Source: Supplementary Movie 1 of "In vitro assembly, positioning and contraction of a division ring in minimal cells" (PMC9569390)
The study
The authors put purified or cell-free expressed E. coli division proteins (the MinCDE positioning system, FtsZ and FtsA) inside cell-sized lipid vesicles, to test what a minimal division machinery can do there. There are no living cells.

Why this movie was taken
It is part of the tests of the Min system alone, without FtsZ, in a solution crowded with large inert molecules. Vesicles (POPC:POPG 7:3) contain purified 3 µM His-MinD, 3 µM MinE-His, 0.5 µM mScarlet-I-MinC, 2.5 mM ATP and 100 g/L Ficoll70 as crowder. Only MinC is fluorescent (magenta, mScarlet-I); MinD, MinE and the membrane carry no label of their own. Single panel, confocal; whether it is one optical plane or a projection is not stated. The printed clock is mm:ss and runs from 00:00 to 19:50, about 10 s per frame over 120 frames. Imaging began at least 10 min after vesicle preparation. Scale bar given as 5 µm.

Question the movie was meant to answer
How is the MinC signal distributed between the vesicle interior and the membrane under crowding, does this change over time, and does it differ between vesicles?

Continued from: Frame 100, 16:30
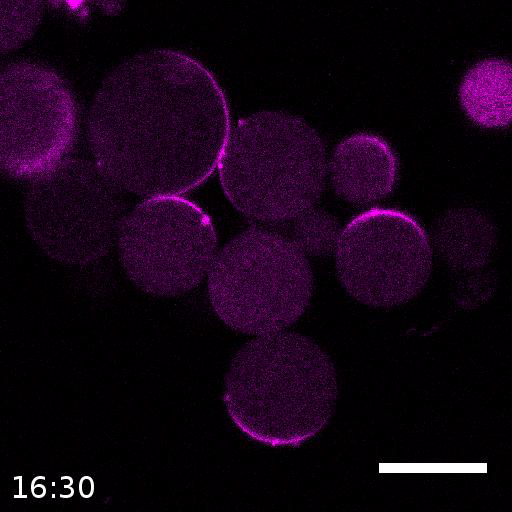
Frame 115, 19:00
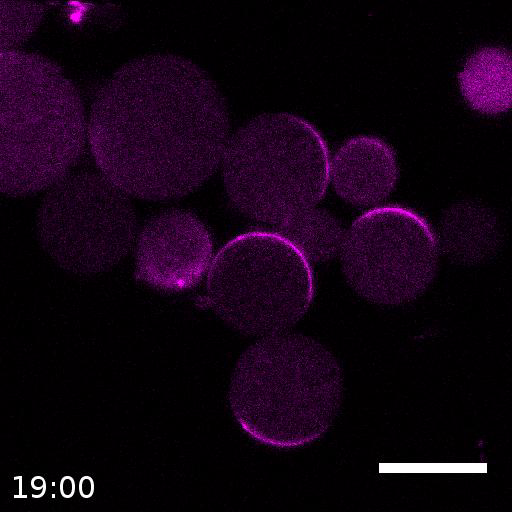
The Min cycle is still keeping time after nearly 20 minutes, so ATP is probably not yet limiting. The lowest vesicle's wave circles in about 75 s, slightly slower than the 70 s of the first minutes. Its pulsing neighbour binds MinC at 17:10–17:20, 18:10 and 19:00, with a brighter lumen between. The central vesicle still alternates over about 100 s, but its axis turns: MinC slides from the flank toward the top at 17:30–17:50 and next binds low on the opposite side at 18:20.

The edge vesicle, now cut nearer its equator, carries a wave: MinC lines its lower flank at 17:20, climbs to the top by 17:50, and repeats this from 18:20 to 18:50. Its visible rim is bare at 18:10 and 19:00, but the lumen does not brighten clearly and half the vesicle lies outside the field, so MinC is probably on the hidden half.

The slow vesicle's crescent becomes a diffuse patch on the far flank by 18:10 and at the bottom by 18:40. Its outline has shrunk, so the focal plane probably grazes its membrane while the wave keeps its direction.

The largest vesicle keeps pulsing about every 30 s, on one flank at 17:00, the opposite at 17:30, then on the first at 17:50, 18:20 and 18:50. The isolated cap holds, while the small cap weakens.

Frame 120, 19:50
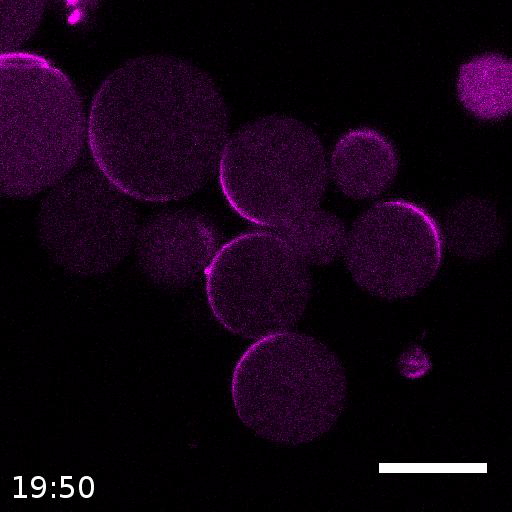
The Min cycle is still running at the end, and the edge vesicle repeats its travelling wave. Its visible membrane is bare through 19:10, MinC lines the lower flank at 19:20, then travels up the flank to the top by 19:50, one minute after its previous passage. Recruitment probably leads and MinE-driven release trails, as in the lowest vesicle. Its lumen stays nearly constant and half the vesicle is outside the field, so the gaps need not mean that MinC becomes soluble.

The largest vesicle has not stopped: MinC lines one flank at 19:20, is gone by 19:30, and lines the opposite flank at 19:50 over a dimmer lumen, supporting irregular alternation. The pulsing neighbour releases MinC by 19:10 and rebinds at 19:50, while the central vesicle switches sides through a bare phase. The lowest vesicle's wave runs without a gap, and the slow vesicle's diffuse patch moves in the same sense.

The isolated cap creeps the other way, arguing against one fixed drift, and the small cap strengthens again. Each vesicle therefore keeps its own MinC partition and rhythm.

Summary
Each vesicle is a closed compartment in which MinD, MinE and ATP run a reaction–diffusion cycle, and MinC reports where MinD is bound. From other work, ATP-bound MinD binds membrane cooperatively and MinE then releases it. MinC crescents are present at 00:00, and the cycle continues to 19:50, so ATP is probably not limiting.

The lowest vesicle sustains a circling wave, with a period near 70 s at first and about 75 s later. The vesicle touching it starts with a travelling crescent, loses it from view by 02:40, and from 05:20 pulses every 50–60 s: abrupt binding, abrupt release, then 30–40 s of recovery. The largest vesicle pulses about every 30 s, often on alternating sides. The central vesicle alternates sides over about 100 s. The slow vesicle's crescent faded three times (03:50, 06:30, 10:10) and reversed direction twice, then circled steadily in about 220 s. The isolated vesicle kept a slowly shifting cap, and the small one went from a nearly complete rim to a one-sided cap.

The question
The movie answers this largely. Under crowding, MinC is shared between a lumenal pool and usually one membrane patch, and the split differs between vesicles. In the pulsing vesicle the lumen falls to about half whenever MinC binds, so up to about half of its MinC moves to the membrane. The largest vesicle's lumen falls by roughly a fifth. In the lowest and central vesicles the lumen varies by only about 2% while the rim pattern changes completely, so there MinC changes position rather than its overall partition. Their bare rims, and most of the slow vesicle's fading, are probably patches outside the focal plane.

Every tracked lumen dims to about half over the movie at a similar rate, as expected from bleaching, so late and early brightness cannot be compared directly. One apparent plane cannot give total bound MinC or tell pole-to-pole oscillation from tilted circling. Without a Ficoll-free comparison, nothing can be attributed to crowding itself, and unlabelled MinD and MinE leave the mechanism inferred.

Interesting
1. One vesicle changed mode. After its travelling crescent left view, its lumen swung about every 40 s with growing amplitude until full pulses began at 05:20. In lipid-covered droplets, pulsing instead preceded standing and then travelling waves (PMC9177070), so this is the opposite order. I am sure of the switch and unsure of the cause; a shift in the balance of MinD binding and MinE release is a guess. Labelling MinD and MinE with separate dyes would test it.

2. The slow vesicle's crescent reversed direction twice, around 02:00–04:00 and at 10:10–10:40, each time while weak. Direction may be chosen anew when the patch is weak rather than set by the membrane. I am fairly sure of the reversals, but a single plane hides tilted paths. Fast volumetric imaging would test this.

3. A small vesicle at the field's edge, opposite the largest, has an unusually bright lumen and little rim at 06:40, 14:00 and 19:50, yet a partial rim from about 08:30 to 10:40. Excess MinC relative to MinD could leave most of it unbound; so could excess MinE, which keeps MinC soluble in droplets (PMC9177070). I am moderately sure of the pattern, as focus could contribute. Titrating MinC and MinE separately would test it.

